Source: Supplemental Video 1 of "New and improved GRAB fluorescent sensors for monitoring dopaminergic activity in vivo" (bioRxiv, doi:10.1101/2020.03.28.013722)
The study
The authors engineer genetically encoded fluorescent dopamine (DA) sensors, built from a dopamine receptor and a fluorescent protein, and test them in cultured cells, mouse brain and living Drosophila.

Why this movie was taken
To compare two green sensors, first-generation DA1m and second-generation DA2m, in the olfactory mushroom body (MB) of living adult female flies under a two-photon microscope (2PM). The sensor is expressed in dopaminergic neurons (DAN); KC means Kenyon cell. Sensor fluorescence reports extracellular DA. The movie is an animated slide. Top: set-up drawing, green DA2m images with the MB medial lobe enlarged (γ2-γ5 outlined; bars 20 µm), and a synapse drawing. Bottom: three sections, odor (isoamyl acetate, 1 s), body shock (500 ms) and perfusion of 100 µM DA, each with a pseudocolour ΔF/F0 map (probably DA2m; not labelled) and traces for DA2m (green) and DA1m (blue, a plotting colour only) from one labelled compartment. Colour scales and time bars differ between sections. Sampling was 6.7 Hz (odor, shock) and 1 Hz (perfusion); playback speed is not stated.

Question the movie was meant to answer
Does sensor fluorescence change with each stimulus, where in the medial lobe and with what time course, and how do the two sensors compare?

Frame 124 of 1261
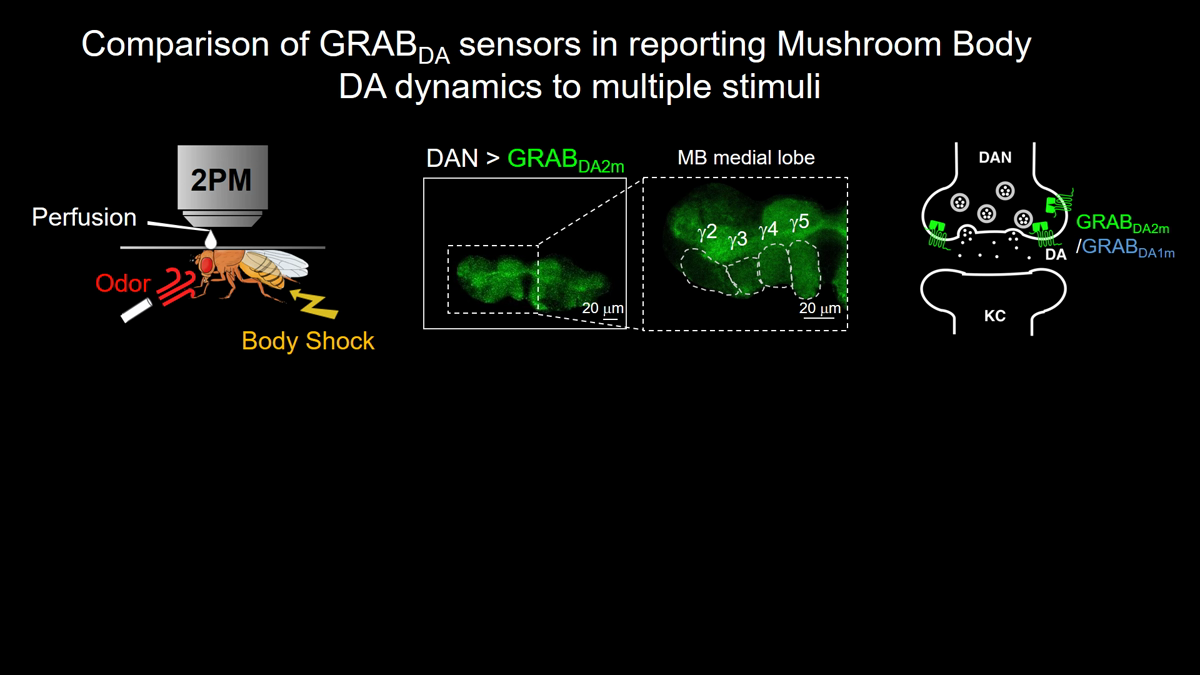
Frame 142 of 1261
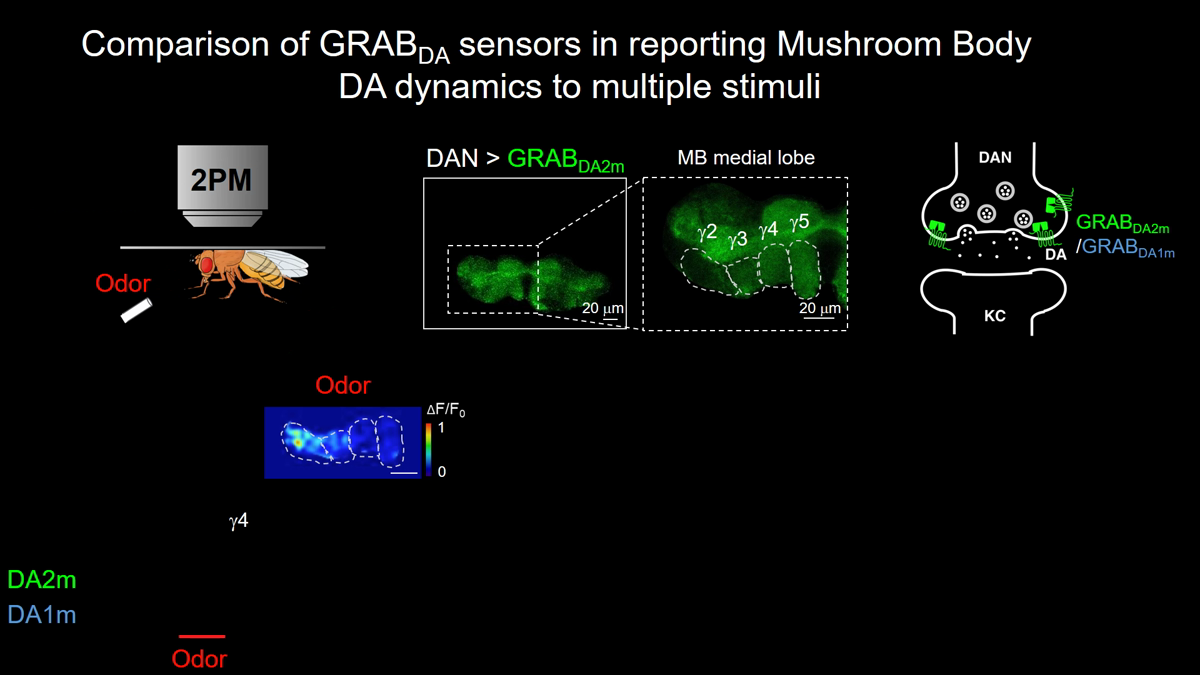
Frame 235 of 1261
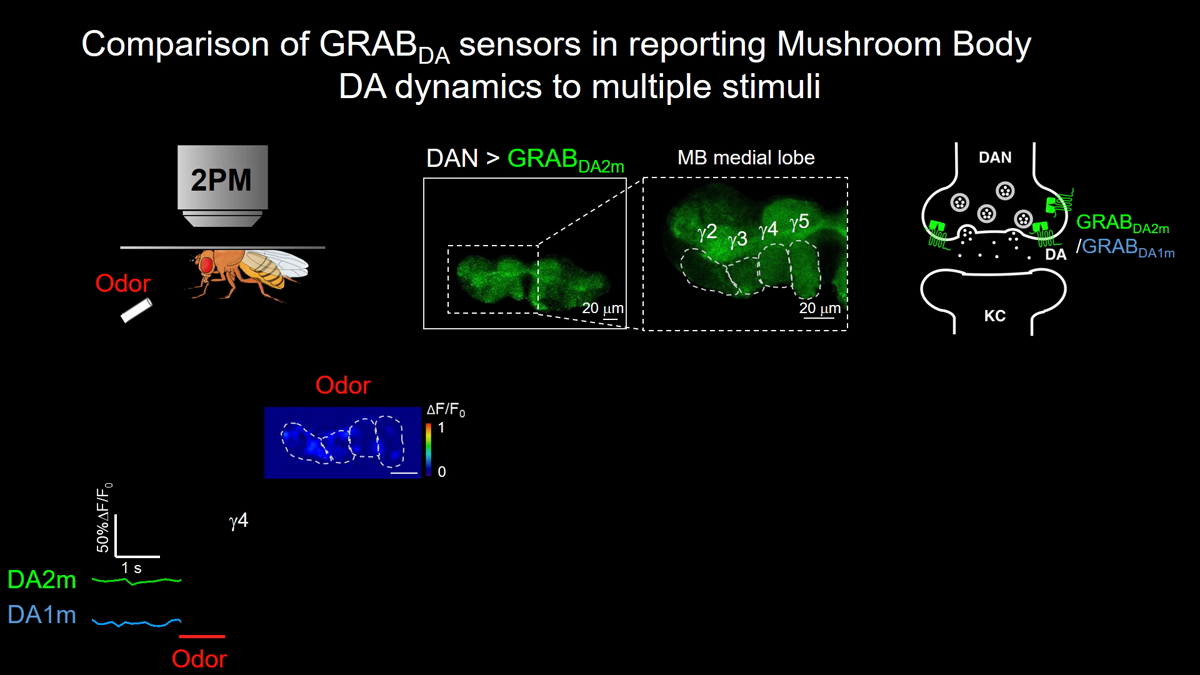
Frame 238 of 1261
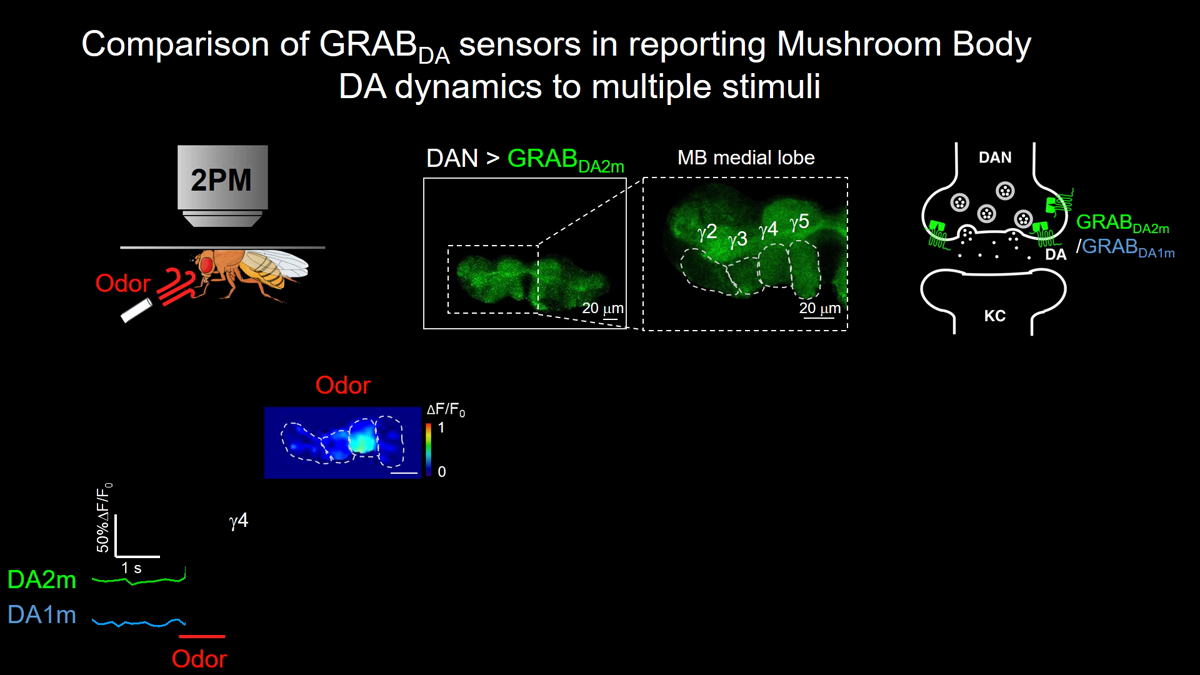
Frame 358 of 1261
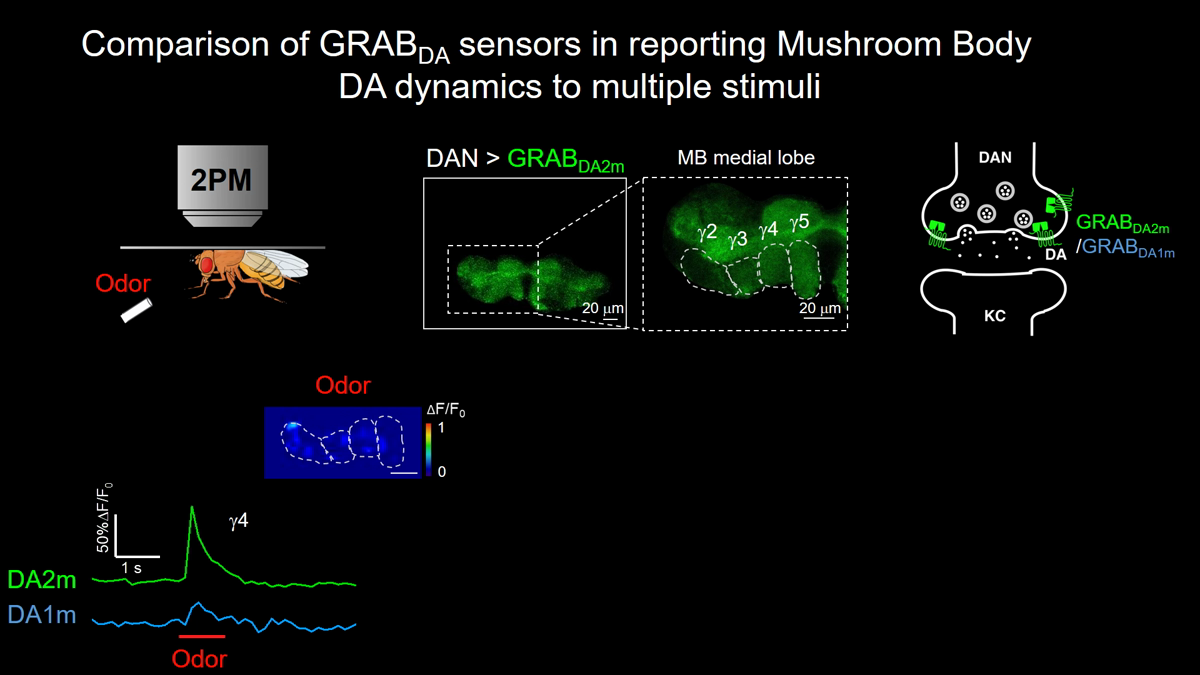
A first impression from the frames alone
Γ2 dopamine signal rises later and outlasts γ4. Seen: γ4 lights first (frame 238). By frame 245 γ4 is already weaker while γ2 carries the strongest patches, and the notes follow γ2 for several samples after γ4 fades. Established: Kenyon-cell axons pass through both compartments, but different dopaminergic neurons supply them (PPL1 for γ2, PAM for γ4). Inference: one odor may write two successive dopamine signals, a fast one in γ4 tied to odor arrival and a slower one in γ2 from polysynaptic input or from the fly's own reaction. Caution: the γ2 signal crosses its upper outline and leaves the lower margin dark, so tissue movement over a dim baseline may enlarge it. The held image also favours γ4.

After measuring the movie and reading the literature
Odor sensor signal lasts longer in γ2 than γ4
In the single odor clip shown (1 of 1), dopamine-sensor light in one part of the fly's memory centre (γ4) flashes and fades, while in another part (γ2) it starts slightly later, peaks after γ4 has faded and lasts longer; whether this is dopamine or partly tissue movement could not be tested, and γ2 also lights up at the start of the clip without odor.

What cannot be tested comes first. This is one odor clip from one fly (1 of 1), on a slide, without raw images, a dopamine-insensitive protein or leg tracking. The cause of the late γ2 signal is therefore open.

What is seen is clear. Converted back to ΔF/F0, γ4 rose at frame 238, peaked at 241 (0.58) and was near baseline by 250. γ2 was at baseline at 238, rose at 241, peaked at 250 (0.38) and dropped at 256, against baseline noise of 0.014. The onset lag is only one decoded frame; the later peak and the width (about 5 against 1.9 decoded frames) are the real difference.

The reader worried that γ2 spilled over its upper outline and left the lower margin dark. Most of this is a drawing error: the outline is about 5 pixels too low. Once moved, the late wave fills upper, middle and lower γ2 (0.47/0.51/0.40), and the order stays. γ4 and γ5 are flat while γ2 is bright, which speaks against a rigid shift. Still, the upper lit edge rises 1-5 px in 6 of 8 columns during the odor, and the silhouette is probably a fixed mask, so local movement or focus change stays possible.

Other results also speak against a clean odor-dopamine reading. All three clips begin with raised signal before a stimulus, and γ2 is prominent in two of them. In the odor clip that early γ2 pattern matches the late wave (r=0.87). The shock map does not match its printed trace, so my time fit of 0.3 s per decoded frame, made against the γ4 odor trace, is unsafe. The γ2 peak lag lies between 0.3 and 0.9 s, and I cannot say if it falls during or after the odor.

The paper plots an odor trace for γ4 only, with peaks for the other compartments. Its single odor map reflects frames 238-241 and not 250. The text gives no timing between compartments.

Calcium responses of dopaminergic neurons to odor already differ in dynamics across compartments, and γ2 and γ3 neurons are reported to follow walking. What is left as new is only the order, a γ4 flash then longer γ2, in a dopamine sensor, in one clip. I think odor-driven dopamine of different duration is the best single explanation (about 0.45), with movement (0.28) and a coincident or behaviour-linked event (0.17) close behind. Two successive learning signals are inference.

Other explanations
1. Local movement or focus change over a patchy γ2 baseline (about 0.28). For: upper edge rises 1-5 px in 6 of 8 columns during the odor; upper γ2 and γ3 brighter than lower with the printed outline (0.49/0.26 and 0.20/0.10 at 250); grainy, ring-like γ2 texture; clip-start events in 3 of 3 clips. Against: γ4 and γ5 flat at 250-256; γ2 nearly evenly filled after outline correction.
2. A spontaneous or movement-linked γ2/γ3 dopamine event that only coincides with the odor, or follows the fly's reaction to it (about 0.17). For: the matching pre-odor γ2 pattern; γ2 and γ3 neurons are reported to follow walking (review). Against: γ2 rises one decoded frame after γ4; mean γ2 odor peak in Fig. 4m is about 0.37 (n=3-10 flies), though peaks say nothing about timing.
3. Slow clearance or sensor off-rate in γ2 (about 0.05). Against: γ2 rises steadily to 250, then falls abruptly.
4. Dopamine spreading from γ4 to γ2 (about 0.05). For: γ3 rises with γ4 and has a small bump at 250. Against: γ3 falls to 0.10 at 247 while γ2 is rising; optogenetic γ2 or γ5 release stayed local.
Clip-start events alone could be laser-onset or bleaching effects; that would not explain the odor-time wave.

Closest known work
Nearest: PMC5476701 (Dylla 2017; opened). TH-GAL4 dopaminergic calcium imaging with 10 s odors; reports that response dynamics and amplitudes differ across compartments, with γ2 and γ4 among those recorded. Same: odor, compartment-specific dynamics. Differs: calcium, longer odor. Left as new: only the order γ4 flash then longer γ2, in a dopamine sensor, in one clip; I did not find it in the text read, and its figures and supplements (traces) were not seen, so it may be there.
PMC7873103 (review; opened): γ2α'1 and γ3 neurons follow walking (citing Berry 2015, Cohn 2015); γ3-5 also (Siju 2020). Primary papers not read; one try at PMC4732734 was not in the collection.
PMC11525173 (opened): voltage imaging of PPL1 neurons including γ2α'1; odor spiking goes up or down with valence and turning; no γ4 in passages read.
PMC8409488 (opened): γ2α'1 calcium responses to odor; no γ4.
PMC11126161 (opened): DA2m, small odor transients in γ lobe; no compartment timing in passages read.
PMC9937650 (opened): DA2m; SMP108 activation raises γ4/γ5 and lowers γ2; not odor timing.
PMC6092020 was not in the collection.

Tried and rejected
- Upper-outline crossing as proof of movement: mostly a fixed 5 px outline offset. But the silhouette test is weak and does not exclude movement.
- Fixed 0.15 s per decoded frame: poorer fit than 0.3 s. The perfusion fit (about 1.75-2.1 s per movie frame, under an assumed trace length) gives no common playback rate, and the shock map and trace disagree, so seconds are not established.
- γ2 pattern as a fingerprint: late γ2 correlates with clip start 0.87, frame 241 0.71, shock 0.69, held map 0.16, perfusion -0.04. This cannot separate dopamine from movement.
- Clip-start event as γ2/γ3-specific: not consistent, since the shock clip begins with γ3/γ4.
- Held image as evidence that γ4 dominates: it reflects mainly frames 238-241.
- Last literature query could not be run.

